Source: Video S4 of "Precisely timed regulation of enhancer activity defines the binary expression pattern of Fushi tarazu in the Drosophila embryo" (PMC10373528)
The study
The authors use live imaging of Drosophila melanogaster embryos to ask how the separate enhancers of ftz, a transcription factor gene that defines cell identity in the early embryo, are coordinated in time. Each enhancer is placed alone in a transcriptional reporter and compared with the endogenous gene.

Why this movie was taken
It is the full-embryo view of the zebra enhancer reporter: a single copy of the ftz transcription unit with 24 MS2 stem loops in its 5′ intron, driven by the zebra enhancer. Maternally supplied MCP-mCherry-NLS marks nuclei (blue) and binds the MS2 RNA, so sites of active transcription appear as dots (accentuated in yellow). Ftz protein was also tagged, but only the mCherry signal is displayed. Single panel; confocal maximum-intensity projections of a flattened living embryo, rotated, with vitelline membrane signal digitally removed. No treatment. The printed clock gives minutes relative to the onset of gastrulation (0), running from −36 to 10 min. Scale bar 20 µm.

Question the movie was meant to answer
Where in the embryo, and when, does the zebra enhancer drive transcription, and does this pattern change over time?

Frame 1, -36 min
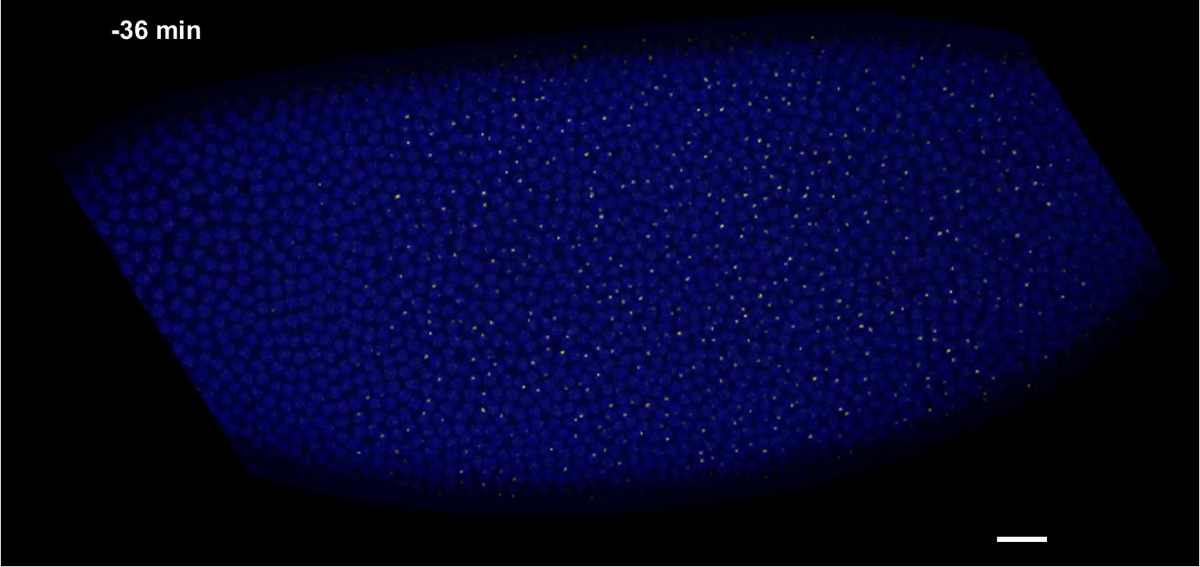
This is a syncytial blastoderm: a single layer of nuclei beneath the embryo surface, which at 36 min before gastrulation should be in nuclear cycle 14, while membranes grow in to make cells. Gap and pair-rule transcription factors now divide the trunk into repeated units, and ftz normally resolves into seven stripes marking alternate parasegments. From other work, the zebra enhancer, next to the ftz promoter, contains activating and repressing pieces, and Caudal binds it directly to drive a broad domain over stripes 4-7; Hairy acts on ftz stripes once they exist, but evidence that it sets them up through zebra is lacking (PMC8527495). Here zebra acts alone, so the movie tests what timing and pattern it can supply without the other enhancers. As polymerases copy the intronic MS2 loops, MCP-mCherry gathers on the nascent RNA, so each dot reports ongoing transcription at the single reporter locus rather than accumulated mRNA or Ftz protein.

The enhancer is already active, but broadly: roughly a third of trunk and posterior nuclei transcribe, with no clear seven-stripe pattern. Nuclei at the end I take as anterior are almost all silent, and active ones become more frequent across a ragged boundary. Many trunk nuclei lack a dot and brightness varies, as expected if loci fire in bursts or are still switching on. Broad activation probably precedes effective repression between stripes.

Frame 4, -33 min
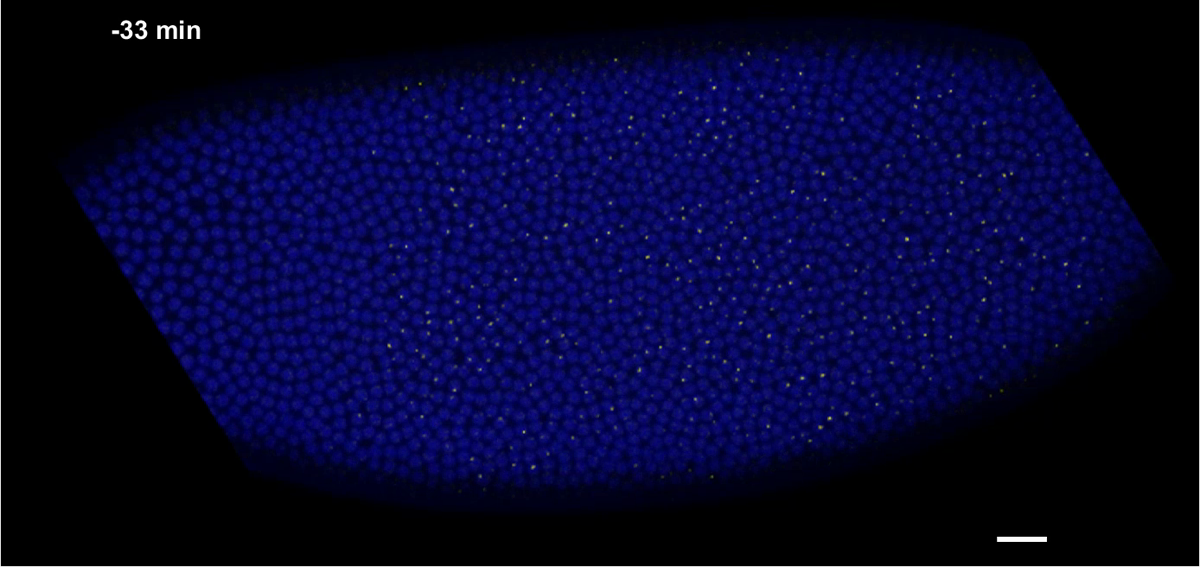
The zebra enhancer's broad activity is thinning before stripes are evident: about a fifth fewer nuclei transcribe than three minutes ago, a gradual loss rather than a sudden shutdown. The loss falls on the trunk, while the most posterior nuclei fire about as often as before. This weakens the earlier idea that silent trunk nuclei were mostly still switching on, since they are not filling in. The ftz unit is short, so polymerases already on it should clear within a few minutes, and a locus that stops initiating soon loses its dot. Repressors are probably beginning to shorten or space out bursts, though waning early activators could do the same; posterior Caudal could explain why the hind end is spared. The remaining active nuclei are scattered, with hints of local clustering but no reproducible stripes, and the anterior stays almost silent.

Nuclei also stand out more sharply from the cytoplasm, consistent with continued import of MCP-mCherry-NLS after the last division; the higher nuclear background could hide some weak dots, but probably not explain the whole decline.

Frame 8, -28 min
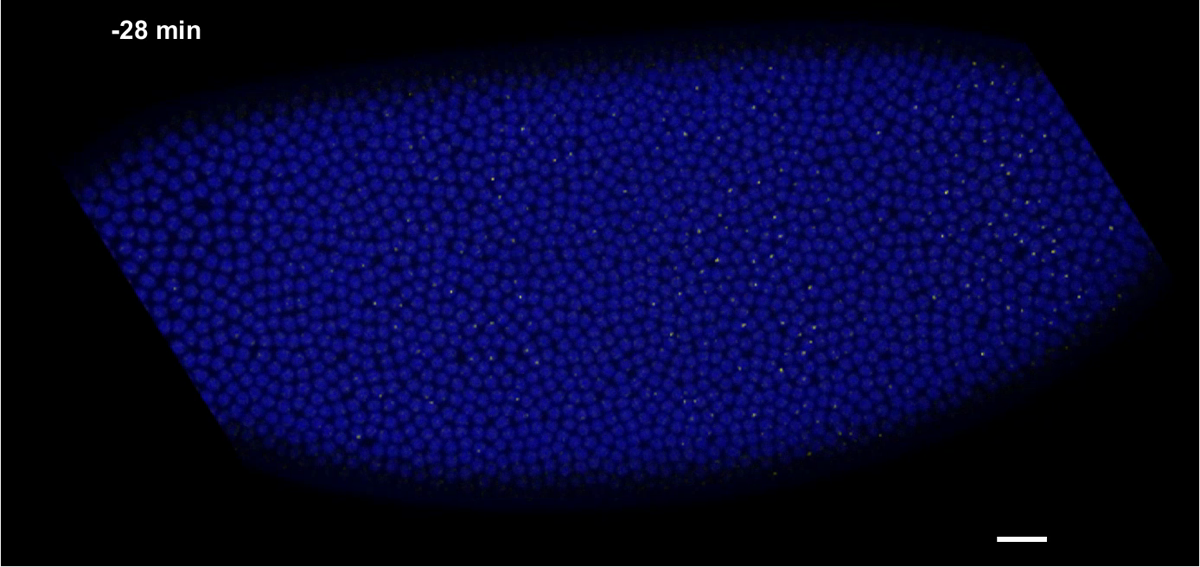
The zebra enhancer's broad activity is breaking into bands, because transcription is being lost mainly between stripe positions. Over five minutes active nuclei fall by more than a third. Firing drops by half to four fifths in the strips that will separate bands and in a wide anterior-middle stretch, yet it holds up in an anterior line at the front of the active region, falls less in two mid-trunk bands, and does not fall at all near the posterior end. A weaker band sits just behind the anterior line. The bands are ragged and only a minority of their nuclei fire, but their spacing is already periodic, so these are probably stripe precursors.

The decline is steady, and many of the lit nuclei change from minute to minute, which fits loci bursting less often better than a synchronous shutdown. A general fading of activators would thin bands and gaps alike, so position-dependent repression is the simpler reading; which repressor acts cannot be told here. The undiminished posterior would fit Caudal, which is known to activate zebra over stripes 4-7 (PMC8527495), though it would not explain the surviving anterior line. Rising nuclear MCP-mCherry may mask the weakest sites.

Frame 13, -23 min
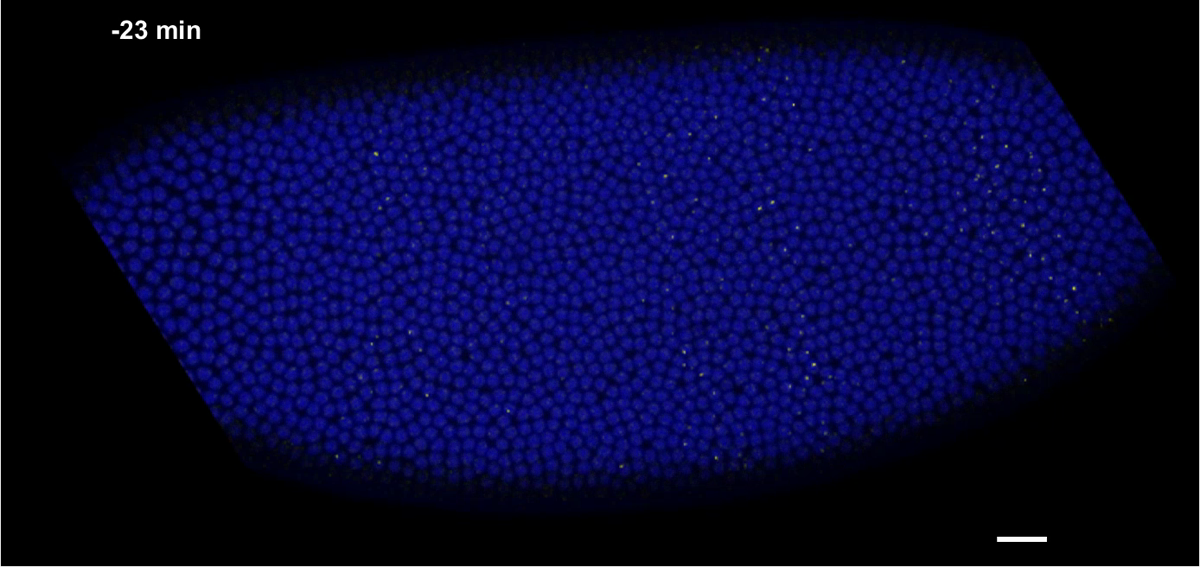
The zebra enhancer's activity is now confined to bands across the body axis, while the nuclei between them fall almost silent. In the anterior trunk, firing has narrowed to a line only a few nuclei wide. Individual nuclei in it switch on and off from minute to minute, but the line stays in nearly the same place, so position, not a particular set of persistently active cells, sets where bursts can occur. Behind it lies a fainter band that is fading, a quiet stretch, two mid-trunk bands about 40 µm apart, another quiet stretch and the broad posterior band. By their spacing these are probably the positions of stripes 1, 2, 4, 5 and 7.

The remaining loss is mostly in the gaps: the anterior line, the more anterior mid-trunk band and the posterior band fire about as often as at -28 min, the other mid-trunk band somewhat less. The posterior band narrows from its anterior side, as nuclei there go quiet while its rear edge stays. This supports repression between stripes as the main process, probably by pair-rule or gap proteins, with general weakening of activators added to it. Even within bands most nuclei lack a dot, so the enhancer sets where bursts may occur without making them frequent.

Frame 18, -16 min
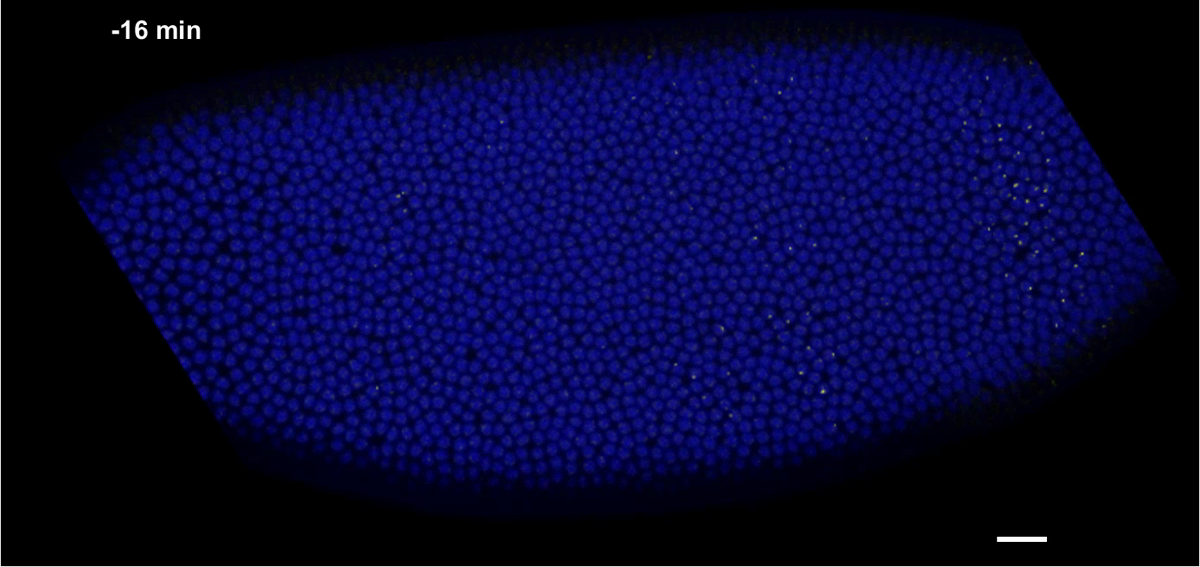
The zebra enhancer is losing output from the front backward, while the posterior band holds steady and tightens. About 40 posterior nuclei fire at -16 min, much as at -23 min, but they lie in a more compact band across the axis, because nuclei on its anterior side have gone quiet. Transcripts of such a short gene should leave the locus within minutes, so a band lasting seven minutes needs repeated new initiation and is not a remnant of the early broad phase. Caudal could supply that activation, with neighbouring repressors sharpening the edges, though this movie cannot separate the two.

The anterior line flickers on in different nuclei and keeps about half its sites by -16 min; it was still recognizable a minute earlier, and this may be a pause between bursts or a real decline. Both mid-trunk bands persist at their earlier positions: the more anterior has thinned by about half, the more posterior much less, and most nuclei in each are silent at any moment. Positional information is therefore persisting while activation weakens toward the head. No late rise in trunk activity has begun.

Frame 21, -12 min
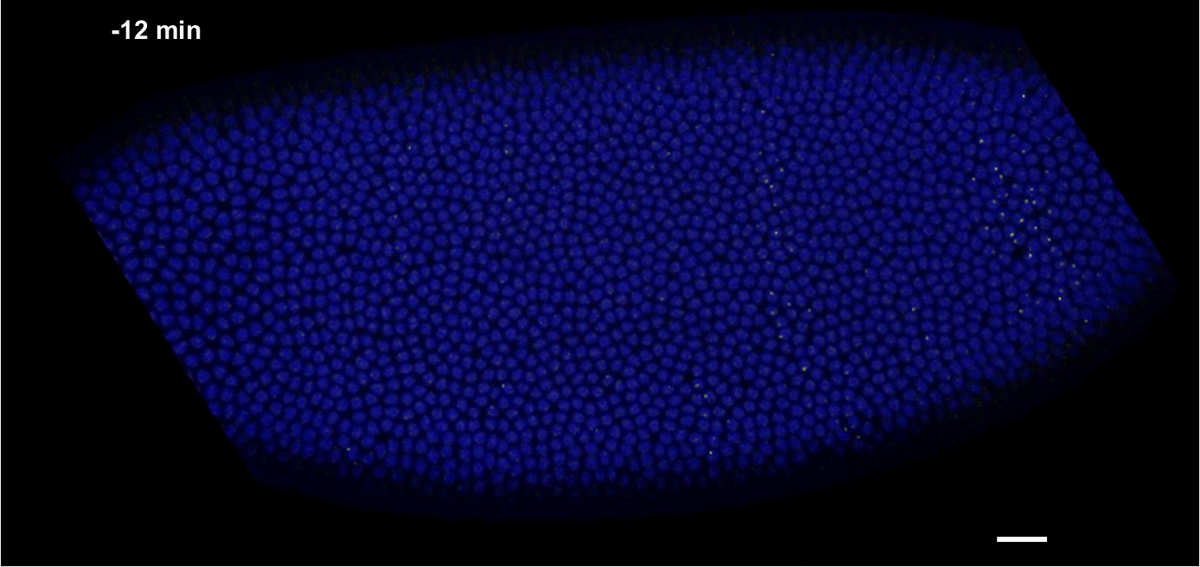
The zebra enhancer keeps its mid-trunk firing in two narrow bands, with the more posterior one now stronger. At -12 min its active nuclei form a broken line a few nuclei wide across much of the axis, which had shown at -15 min and thinned to half at -13 min; the more anterior band is sparser but still marked. Both stand where they stood earlier, so bursts are recurring at fixed axial positions rather than building up. Relative to the nuclei around it, the more posterior band has narrowed only slightly since -16 min. Probably permissive strips between repressor domains persist while activation stays weak.

The posterior band keeps reinitiating at an almost unchanged rate. Some of its nuclei stay lit from one minute to the next and others swap, and it remains the strongest site. In the anterior trunk, a pair of neighbouring nuclei fired at -13 min and were dark a minute later; the anterior line keeps only a few, mostly faint sites, so the earlier dimming there looks more like a lasting decline than a pause.

Endogenous ftz is known to make strong stripes around this stage, so other enhancers probably supply most of that output.

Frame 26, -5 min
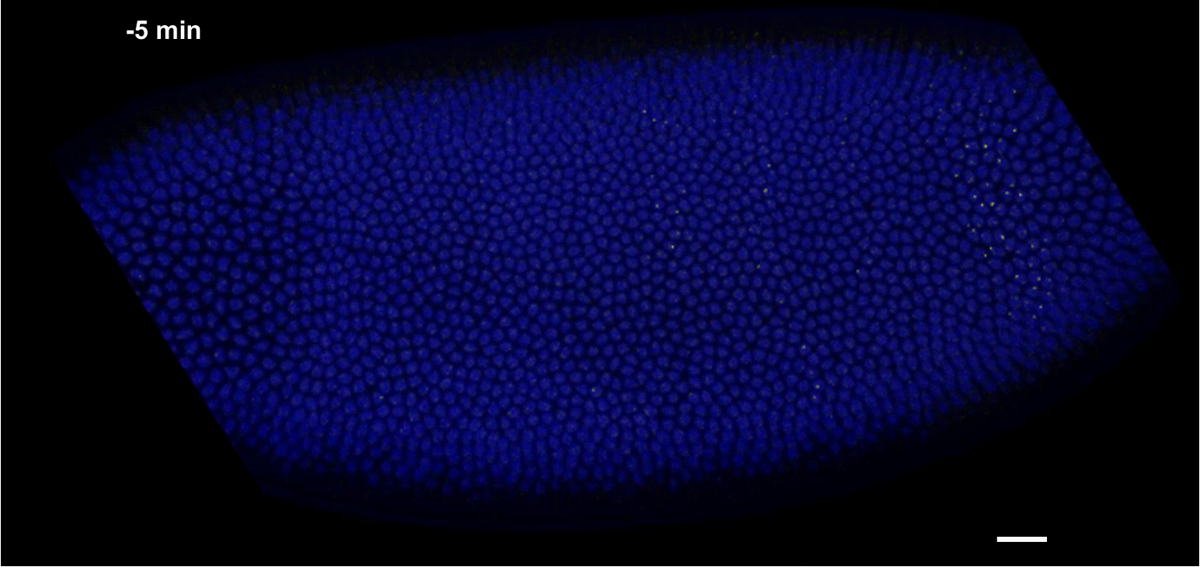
The zebra enhancer is still firing weakly along the same two mid-trunk lines, which are becoming thinner. The more anterior line shows clearly from -11 to -8 min and keeps about a dozen sites at -5 min; the more posterior falls from about thirty sites to about a dozen. Many of the lit nuclei change at each time point, so these are probably narrow permissive strips between repressor domains, where occasional bursts get through. Compared with their loose form at -28 min, both lines have lost mainly nuclei on their posterior side, while their front edges have hardly moved. Endogenous ftz stripes are also known to narrow from the posterior, around gastrulation (PMC5633203).

The posterior band remains the strongest and fires as often as before. It lies slightly further forward, but more than half of this comes from the tissue: posterior nuclei themselves move forward by roughly 4 µm, and relative to them the band shifts less than one nucleus. Anterior nuclei move the opposite way, so the trunk is being compressed along its axis, and nuclei along one flank look more crowded as gastrulation nears. The anterior trunk is almost silent. Sparse sites still recur at faint intermediate positions, but zebra alone shows no strong late stripes.

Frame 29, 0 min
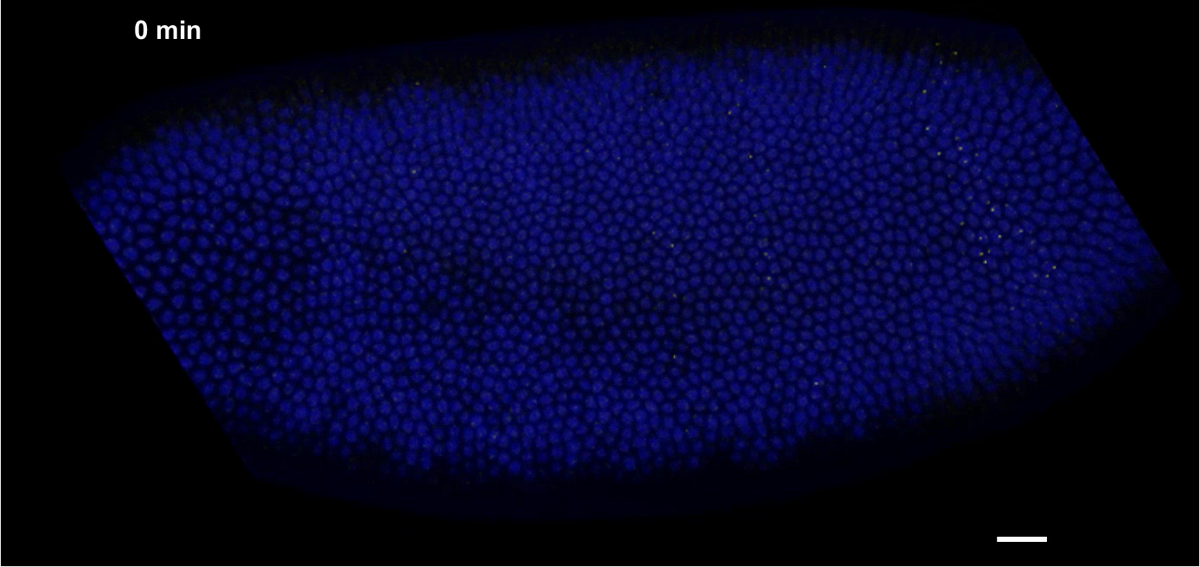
The zebra enhancer enters gastrulation with its output falling everywhere. The posterior band, which had held steady, drops by nearly half between -5 and 0 min. Its remaining nuclei are still spread over a few nuclear widths, so this is fewer bursts across the band more than a sharper band. Weakening activation is the simplest cause, with repression at its edges possible. Both mid-trunk lines recur at -3, -2 and 0 min but shrink to fewer than ten changing nuclei each, which supports fixed permissive positions with rare bursts. A few isolated anterior-trunk nuclei also fire at 0 min, too few to call a stripe.

The epithelium is only starting to deform. Nuclei at the two ends move toward the middle by roughly 1-3 µm, and there is almost no movement across the axis yet. By 0 min nuclei dim in a patch elongated along the body axis in the anterior-to-middle trunk, and the flank margins turn ragged. Probably these nuclei are shifting in depth as the sheet bends; no furrow is resolved, and the movie does not show what moves them. Nuclei leaving the imaged depth could hide some transcription sites there, though the posterior loss lies outside that patch.

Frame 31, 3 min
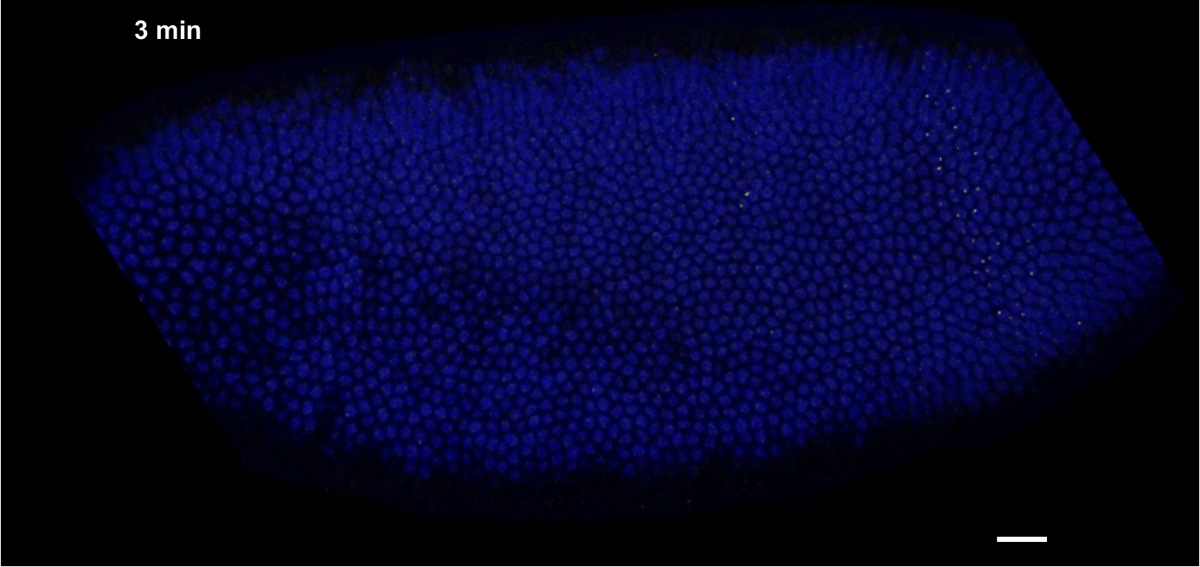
The zebra enhancer keeps reinitiating in the posterior after gastrulation begins. Firing nuclei form a fairly continuous line across the axis at 2 and 3 min, narrower and more regular than at 0 min, though still with strays beside it. About 30 nuclei fire, up from 24, but this only returns to the level just before gastrulation, so it is burst variation rather than a rise. The line narrows mainly because nuclei on its posterior side have gone silent, as if a repressor domain were advancing from behind. Ftz with Ftz-F1 is an unlikely helper, because that feedback is known to act through the separate upstream element (PMC12752513). In the mid-trunk, the more posterior line still has a few sites at 3 min, including two neighbouring nuclei, while the more anterior one is almost silent. Zebra still falls well short of seven stripes.

The epithelium is deforming more strongly. Between 2 and 3 min the whole visible surface, head included, begins to slide across the axis by about 2 µm, away from the crowded flank. Nuclei crowd along that flank, and dim gaps deepen near the head-trunk boundary, where a nascent cephalic furrow is possible but unresolved. The axial dim patch has not become a furrow, and this surface may be lateral.

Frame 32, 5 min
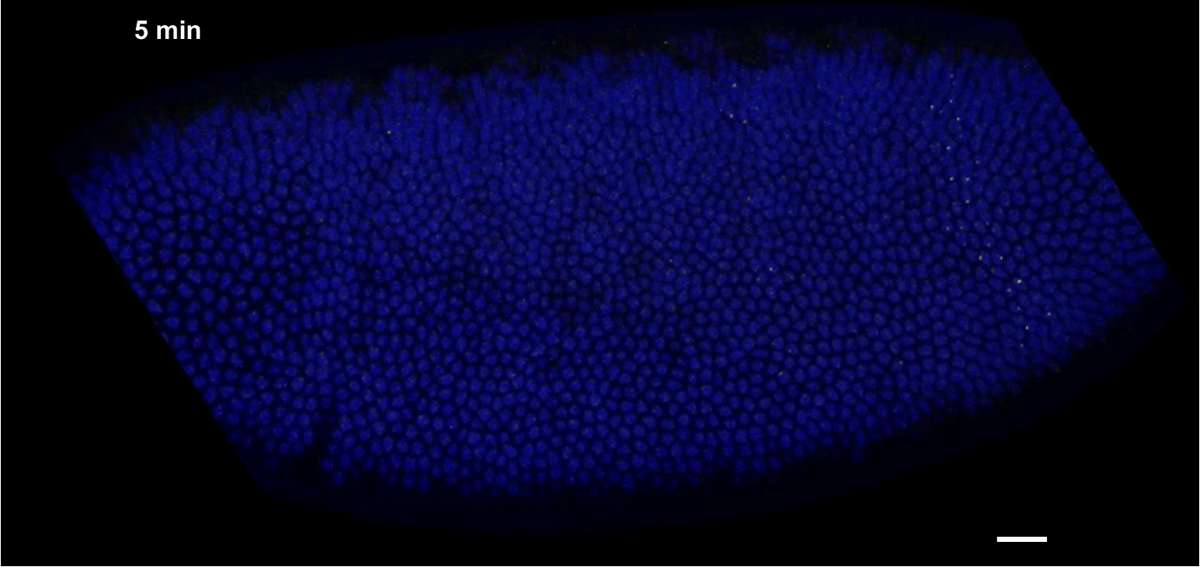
The zebra enhancer keeps bursting at the same posterior position, and the active nuclei now form a more orderly line, one or two nuclei wide, across most of the visible surface. The strays beside it at 3 min are fewer and the total has dropped by about a quarter, so the gain is in precision while output falls. Sharper repressor borders, with weak activation left between them, could explain this. In the mid-trunk, the more posterior line is marked again by scattered sites across the axis, while the more anterior one remains almost silent. Zebra alone still does not make seven robust stripes.

At the head-trunk boundary, nuclei on one flank now part around a narrow dark cleft, strengthening the case for a cephalic furrow beginning to fold inward. The sheet's slide toward that flank has sped up to about 4-5 µm since 3 min. The axial dim patch has partly refilled with visible nuclei, which fits a temporary change in depth.

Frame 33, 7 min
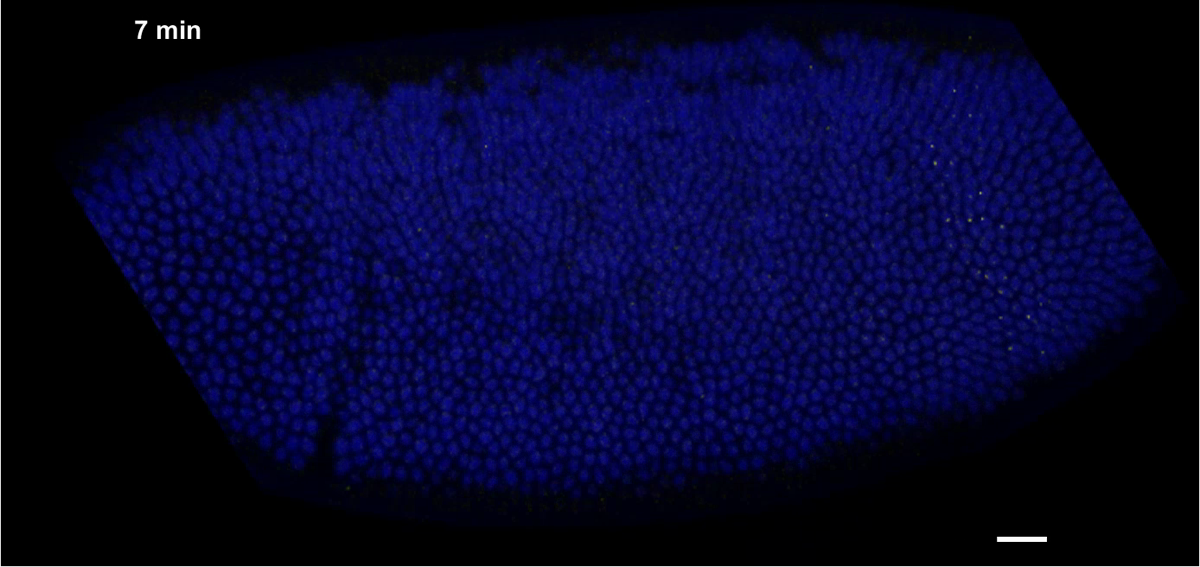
The zebra enhancer keeps firing at its posterior position while the mid-trunk lapses again. The posterior line still crosses most of the visible surface at 7 min, but it is more ragged than at 5 min: in its middle, several active nuclei sit side by side along the body axis, so the line is locally three or four nuclei wide. The precision seen at 5 min was therefore at least partly temporary. Burst-to-burst variation is the simplest cause, though early cell rearrangement could also be disordering the row. The more posterior mid-trunk line drops to a few faint sites, so its brief return was not the start of a sustained stripe.

Morphogenesis now changes faster than transcription. The cleft at the head-trunk boundary has widened at the flank, and a dark, gapped track runs from it across the surface, as expected for a cephalic furrow extending. The whole visible surface, head as well as trunk, has slid about 7-10 µm toward the flank with the cleft since 5 min. In other embryos the surface flows toward the ventral side as the ventral furrow forms (PMC5843464), so the ventral side probably lies beyond that flank, though a roll of the embryo could add to the motion. Nuclei along the opposite flank and into the mid-trunk are more tightly packed; overlap there may hide weak sites.

